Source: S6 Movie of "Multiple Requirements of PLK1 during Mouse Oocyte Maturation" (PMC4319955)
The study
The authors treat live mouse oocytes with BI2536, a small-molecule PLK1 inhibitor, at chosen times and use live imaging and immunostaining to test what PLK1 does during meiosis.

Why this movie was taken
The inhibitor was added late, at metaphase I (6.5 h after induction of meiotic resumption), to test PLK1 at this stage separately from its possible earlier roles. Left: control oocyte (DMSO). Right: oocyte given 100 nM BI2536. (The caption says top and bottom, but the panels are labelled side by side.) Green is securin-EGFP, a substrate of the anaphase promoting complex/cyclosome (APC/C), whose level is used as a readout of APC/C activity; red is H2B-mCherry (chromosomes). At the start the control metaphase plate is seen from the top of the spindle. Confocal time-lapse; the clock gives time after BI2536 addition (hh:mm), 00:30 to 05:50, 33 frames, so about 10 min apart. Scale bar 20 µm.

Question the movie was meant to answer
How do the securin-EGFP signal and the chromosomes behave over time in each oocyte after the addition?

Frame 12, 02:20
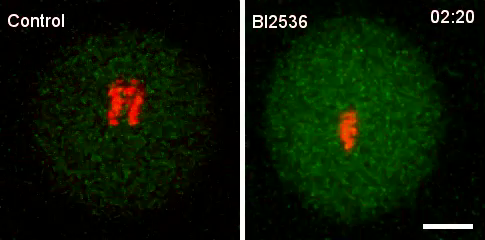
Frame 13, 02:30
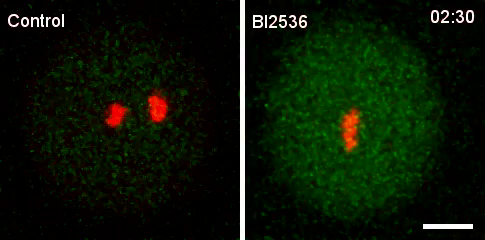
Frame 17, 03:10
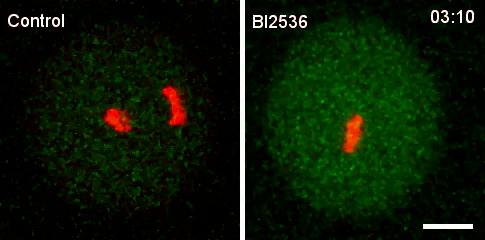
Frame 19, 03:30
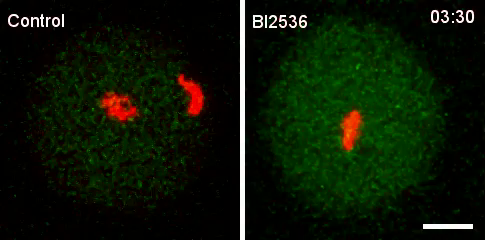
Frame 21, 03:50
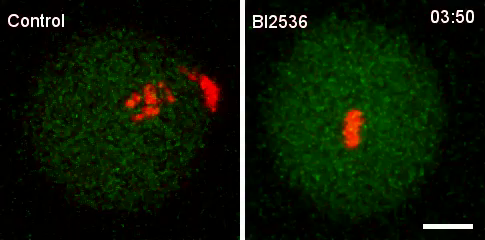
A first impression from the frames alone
The treated oocyte's flat securin plateau may hide continued partial APC/C activity. Seen: treated securin-EGFP stays near 75 to 60% of its start from 02:10 to 05:50 and never rises, whereas the control rebuilds from about a fifth to more than 80% between 02:30 and 05:50. Inference: if the treated oocyte makes securin-EGFP at a similar rate and APC/C were fully off, its signal should climb well above its start over these hours. A flat or slowly falling level then implies substantial turnover, so PLK1 inhibition would leave a throttled APC/C that cannot push securin below the separase threshold, not a silent one. Two alternatives are weaker translation of the injected message under the drug, and higher synthesis specific to meiosis II in the control.

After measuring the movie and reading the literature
Does a flat securin level hide continuing destruction?
In one mouse egg cell given a PLK1 blocker late in its first division, an anaphase-blocking protein falls by about a third and then drifts slowly down instead of rebuilding; the original paper already plots this, and nothing here tests whether the level is held by hidden destruction or by destruction having nearly stopped.

The tests that would decide this finding cannot be run on these movies: there is no cycloheximide or proteasome block on the plateau and no non-degradable securin. The cause of the flat level is therefore untested.

What is seen is clear in the one treated oocyte. Its securin starts to fall when the control's does, at 01:20-01:30, but at about 0.20 rather than 0.68 per hour. It bends near 0.72 and drifts down at 0.042 +/- 0.006 per hour to about 0.6, while the control falls to 0.22, divides and rebuilds to 0.84. Saturation and movement do not explain this; bleaching may explain part of the drift. In all 3 non-dividing BI2536 oocytes I measured that had lost securin, it was not rebuilt.

The paper already reports the core. Figure 6D plots the plateau for its treated group, from about 0.72 to 0.65, and Figure 6E the slower degradation. The text concludes that PLK1 is needed for full APC/C activation. Left over is whether the later level is a balance of synthesis and destruction.

That step needs treated oocytes to make securin as fast as the control rebuilds it. The paper's other data speak against assuming so. With BI2536 from the start, read by the authors as APC/C not activated, securin gains perhaps 0.02 per hour. The control here rebuilds at 0.206 per hour, about four times the Figure 6D mean, and the S7 control stays nearly flat in meiosis II. The plateau then needs a rate constant anywhere from 0.07 to 0.4 per hour (inference).

Several results favour the first reader. Securin turns over in meiosis I when synthesis is blocked (PMC8280194), so a flat level is not proof of inactivity. BI2536 did not significantly reduce a cyclin B1 reporter's translation (PMC11190569) or change 4E-BP1 phosphorylation (PMC5462087). H2B-mCherry keeps rising here, and one dividing BI2536 oocyte in S7 regains about as much securin as its control. A further rival is APC/C closed again by Emi2, whose removal in meiosis I needs PLK1 (PMC11811201). Fits cannot separate balance from shut-off.

The threshold claim is weakened by Figure 7D, where non-dividing treated oocytes reach the control minimum after MG132 release.

Verdict: observation confirmed and already plotted; hidden turnover possible, not shown.

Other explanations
(1) The first reader's balance, with substantial APC/C activity hidden by synthesis: about 30%. For: 100 nM BI2536 did not significantly lower Ccnb1 reporter translation, though it trended down (PMC11190569), nor alter 4E-BP1 phosphorylation (PMC5462087); H2B-mCherry rises; securin turnover in meiosis I is documented; the S7 BI2536 oocyte with abnormal segregation regains about as much securin as its control (0.2 to 0.36), although a shared step near 5 h in several S7 traces inflates this. Against: flat securin also occurs with BI2536 alone and in the S7 control in meiosis II.
The rest can coexist, so percentages are for a contribution. (2) Higher synthesis in meiosis II, making the control an invalid reference: about 50%; the rise is 0.206 per h here, about 0.05 in the Fig 6D mean and near zero late in S7. (3) Weaker translation under BI2536: about 15%; checks speak against it, but tested other messages and earlier treatment. (4) APC/C re-inhibited by Emi2, whose removal in meiosis I needs PLK1 (PMC11811201): about 30%; no Emi2 data here. (5) SAC reactivation: about 10%; the plate stays aligned. (6) Bleaching behind part of the drift: about 30%; fitted 0.064 +/- 0.013 per h, no direct control.

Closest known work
Nearest: PMC4319955 (the source, opened): the same curve and the same conclusion of incomplete APC/C activation. Left over as new: only the untested question of what holds the later level. PMC8280194 (passages opened): cycloheximide reveals securin turnover in mouse meiosis I, and nocodazole slows but does not abolish loss; same principle, no PLK1 inhibitor in the passages read. PMC6770151 (passages opened): proTAME stabilises securin and washout gives slow loss, read as incomplete APC/C activation; different inhibitor. PMC2947999 (passages opened): low Cdc20 gives inefficient securin and cyclin destruction and late anaphase; genetic. PMC11811201 (passages opened): PLK1-dependent Emi2 degradation in meiosis I, frog and mouse; no matching securin plateau read. PMC11190569 and PMC5462087 (passages opened): BI2536 has little effect on the translation readouts tested. PMC9993042 (passages opened): BI2536 in late metaphase I, cortical actin; no securin found. PMC9818836 (review, passages opened).

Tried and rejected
Saturation, drift and focus loss as the cause of the flat level: not supported. Single decay to zero: fits worst. Model fits as a decision between balance and shut-off: tie once bleaching is allowed. Pre-onset slope as a synthesis rate: too noisy, control 0.066 +/- 0.068, BI2536 -0.054 +/- 0.059 per h. H2B-mCherry as proof of translation: suggestive only. S7 as a quantitative synthesis reference: display blended with DIC and a shared step near 5 h. S5 early slopes: the imaged volume follows the chromosomes and early frames dip, so they are rough.

